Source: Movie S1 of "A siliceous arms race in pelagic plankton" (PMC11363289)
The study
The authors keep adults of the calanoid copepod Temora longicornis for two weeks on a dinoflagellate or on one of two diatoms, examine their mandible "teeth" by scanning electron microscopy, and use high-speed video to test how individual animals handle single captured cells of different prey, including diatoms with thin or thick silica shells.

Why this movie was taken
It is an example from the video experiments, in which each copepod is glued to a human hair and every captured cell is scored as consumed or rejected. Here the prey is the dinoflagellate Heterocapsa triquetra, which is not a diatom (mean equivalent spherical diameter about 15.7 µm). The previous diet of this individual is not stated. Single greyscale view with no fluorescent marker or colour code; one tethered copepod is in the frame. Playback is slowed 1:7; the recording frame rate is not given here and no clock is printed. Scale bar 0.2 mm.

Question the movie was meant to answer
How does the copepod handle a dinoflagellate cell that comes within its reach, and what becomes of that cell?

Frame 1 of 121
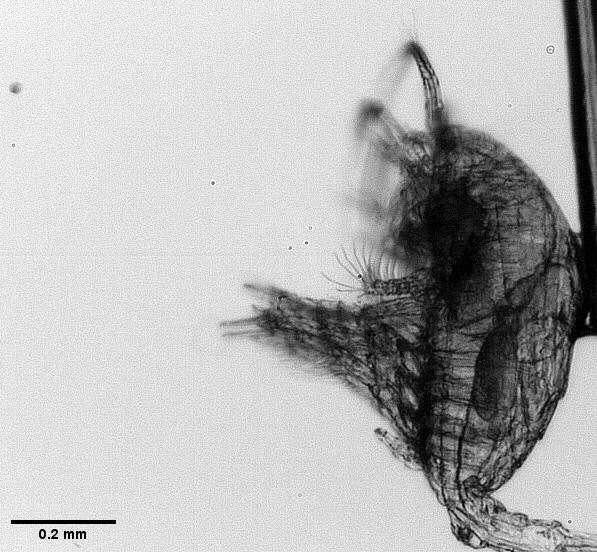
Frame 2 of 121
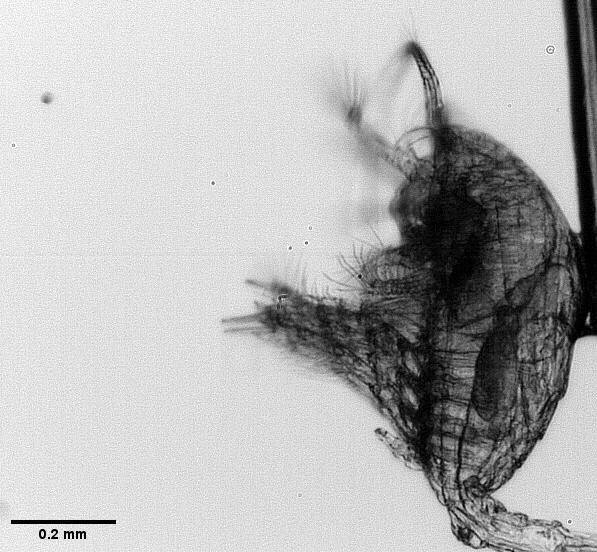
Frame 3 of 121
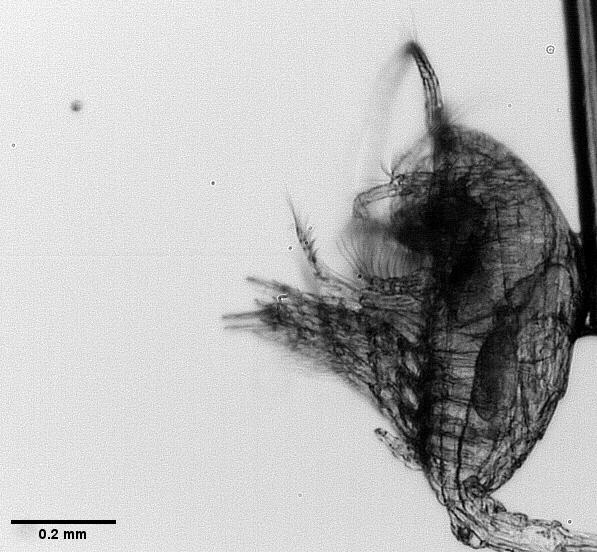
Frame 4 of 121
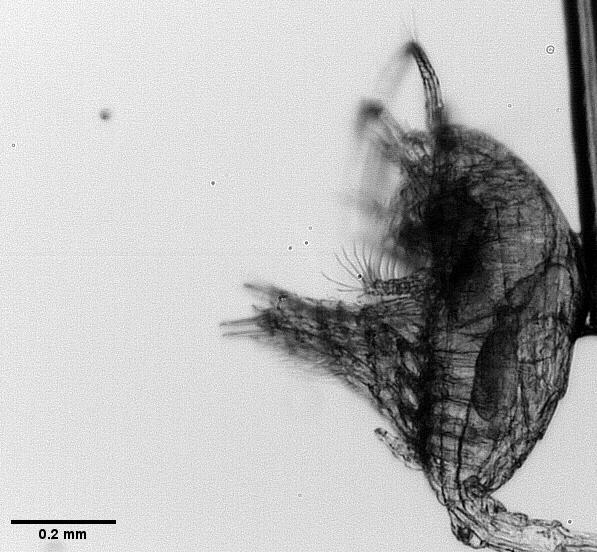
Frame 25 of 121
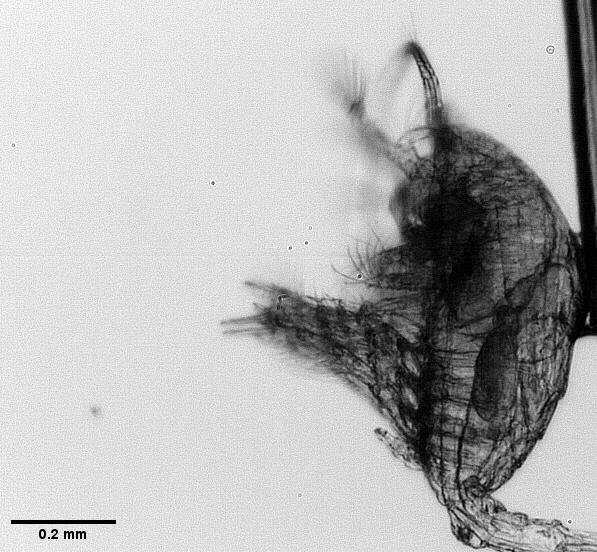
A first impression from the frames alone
The cell slows and turns posteriorly as it nears the mouthparts, when compared at matched beat phase. Seen: frames 1, 4 and 7 share one limb posture and frames 11 and 14 share another, so each step within a set spans a whole apparent beat. By eye against the scale bar, net travel falls from about 60 µm per frame (1 to 4) to about 50 (4 to 7) and about 40 (11 to 14). The heading swings toward the comb and the image blurs. Established: water drawn by a feeding current usually speeds up toward the limbs that drive it. Inference: a slowing cell could mean that part of its velocity turns into depth, that net inflow weakens where reciprocating strokes cancel, that the water there is being steered toward the maxilla, or that the dinoflagellate swims against the flow. The notes describe rocking near the limbs but not this net loss of speed.

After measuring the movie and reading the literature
Prey cell slows and turns near copepod mouthparts
One dinoflagellate drifting toward a feeding copepod lost a third to a half of its visible speed and bent tailward near the mouthparts; a diatom in a second movie did the same while staying in focus, but the prey in a third movie did not slow, so this is probably ordinary water flow along some paths rather than behaviour of the cell.

The slowing is real in the images, but its cause in this movie is not settled and it is not general. No three-dimensional tracking or tracer test can be made from these single-view films, and the one other approach that could have repeated it cleanly at close range, in Movie S2, did not.

In Movie S1 one Heterocapsa-sized cell is drawn toward the tethered copepod. The limbs beat once per three frames, about 33 Hz at the stated 100 fps, so three-frame steps are phase matched. Beat by beat the cell's in-plane travel falls 59.5, 52.4, 48.5, 42.9, 37.4 µm per frame, and its heading swings from 16° to about 60° tailward. The reader's estimates were accurate. Motion toward the body shrinks while tailward motion grows. A cell leaving past the animal is measured speeding up, so the tracking does not create slowing. In the last window, against the limbs, speed rises again from 31 to 37.

In Movie S3 the prey, captioned as a diatom, drops from 67-68 to 33-34 µm per frame and turns tailward, whatever beat period between 3.5 and 4.0 frames is assumed. It stays sharp through frame 16, whereas a second cell in that movie visibly blurs. So at least one cell that cannot swim slows without obvious motion in depth. It, too, speeds up in the last window, and it blurs afterwards.

In Movie S2 the prey keeps 52-67 µm per frame from 337 to 58 µm from the body, with two-beat averages of 57-62. Slowing therefore occurs in 2 of 3 approaches. The S2 path is already mostly tailward, which would fit a turning flow, but I noticed that afterwards.

The S1 cell blurs steadily, and my diffraction estimate allows anything from tens to hundreds of micrometres of depth travel. Depth could explain most of its lost speed. I put real slowing in a turning current at about 60% and depth at about 35% for S1. Upstream swimming is very unlikely: the shortfall is 2-3 mm/s, against 0.15 mm/s quoted for another flagellate, and a diatom does the same.

The source paper uses these videos only to count captures and rejections; its one figure and the mandible dataset page show no trajectories. The nearest paper opened reports prey accelerating toward nauplii of this species. What is left as new is a small measurement of two adults' prey, consistent with ordinary flow beside a body; unopened flow studies may already contain it.

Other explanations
1) Motion in depth gives most of the S1 loss: ~35%. For: steady blurring; constant total speed needs ~380 µm cumulative depth, and an opaque-disc diffraction model maps the blur to about 200-450 µm. Against: that calibration is unstable (a phase-object variant gives ~50 µm), and S3 slows while sharp. Not excluded for S1.
2) Prey swims against the flow: <3%. The shortfall is 2-3 mm/s. Rhodomonas is quoted at 0.15 mm/s and as unable to escape a Temora nauplius current; Heterocapsa's own speed was not found. Protist jumps are quoted at <5 mm/s, so a jump is not excluded by speed, but the loss is gradual over five beats. The S3 diatom slows too.
3) Beat aliasing: <3%. Period 2.99-3.02 frames; all three phase series fall.
4) Tracking artefact: <2%. The outgoing cell is measured speeding up.
5) Active steering by the copepod before contact: ~10% as a contributor. No change in limb posture seen by eye before frames 17-18; not measured.

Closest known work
Nearest opened: PMC3483301 (passages). Same: T. longicornis, prey in a feeding current, high-speed video. Differs: nauplii, where the current 'accelerates in towards the nauplius to an average peak velocity of 3.1 mm/s'; no slowing before contact in the passages read. What is left as new: beat-averaged slowing in one adult of this movie (and one in S3).
PMC6882890 (opened): free-swimming Leptodiaptomus, 34 Hz beat, rocking tracer particles, classical hourglass flow; analyses the oscillation after removing the mean path, not net slowing.
PMC10336373 (passages): feeding versus swimming currents; no matching speed profile found.
PMC3356345 (passages): holographic Acartia; no per-beat slowing in passages returned.
Leads not opened: Malkiel 2003 3D flow around a calanoid (cited); tethered Temora flow studies (recalled). They may already contain this flow profile.

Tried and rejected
Aliasing and duplicate frames: rejected. Forced slowing by the tracker: rejected (outgoing cell speeds up). Choice of beat period in S3: result unchanged for 3.5-4.0 frames. Depth calibration by simulated diffraction: too model-dependent to settle S1. Depth as the whole explanation in S3: unlikely through frame 16.
Withdrawn after recheck: a general slowing zone 0.2-0.4 mm from the body, because S2 crosses the same distances at near-constant speed; and the excuse that S2 is merely confounded: its two-beat averages stay at 57-62 µm/frame.
Other counter-measurement: the bypassing S3 cell slows 48 to 39 and then speeds to 61 µm/frame while blurring, so projected speed alone is an ambiguous measure.

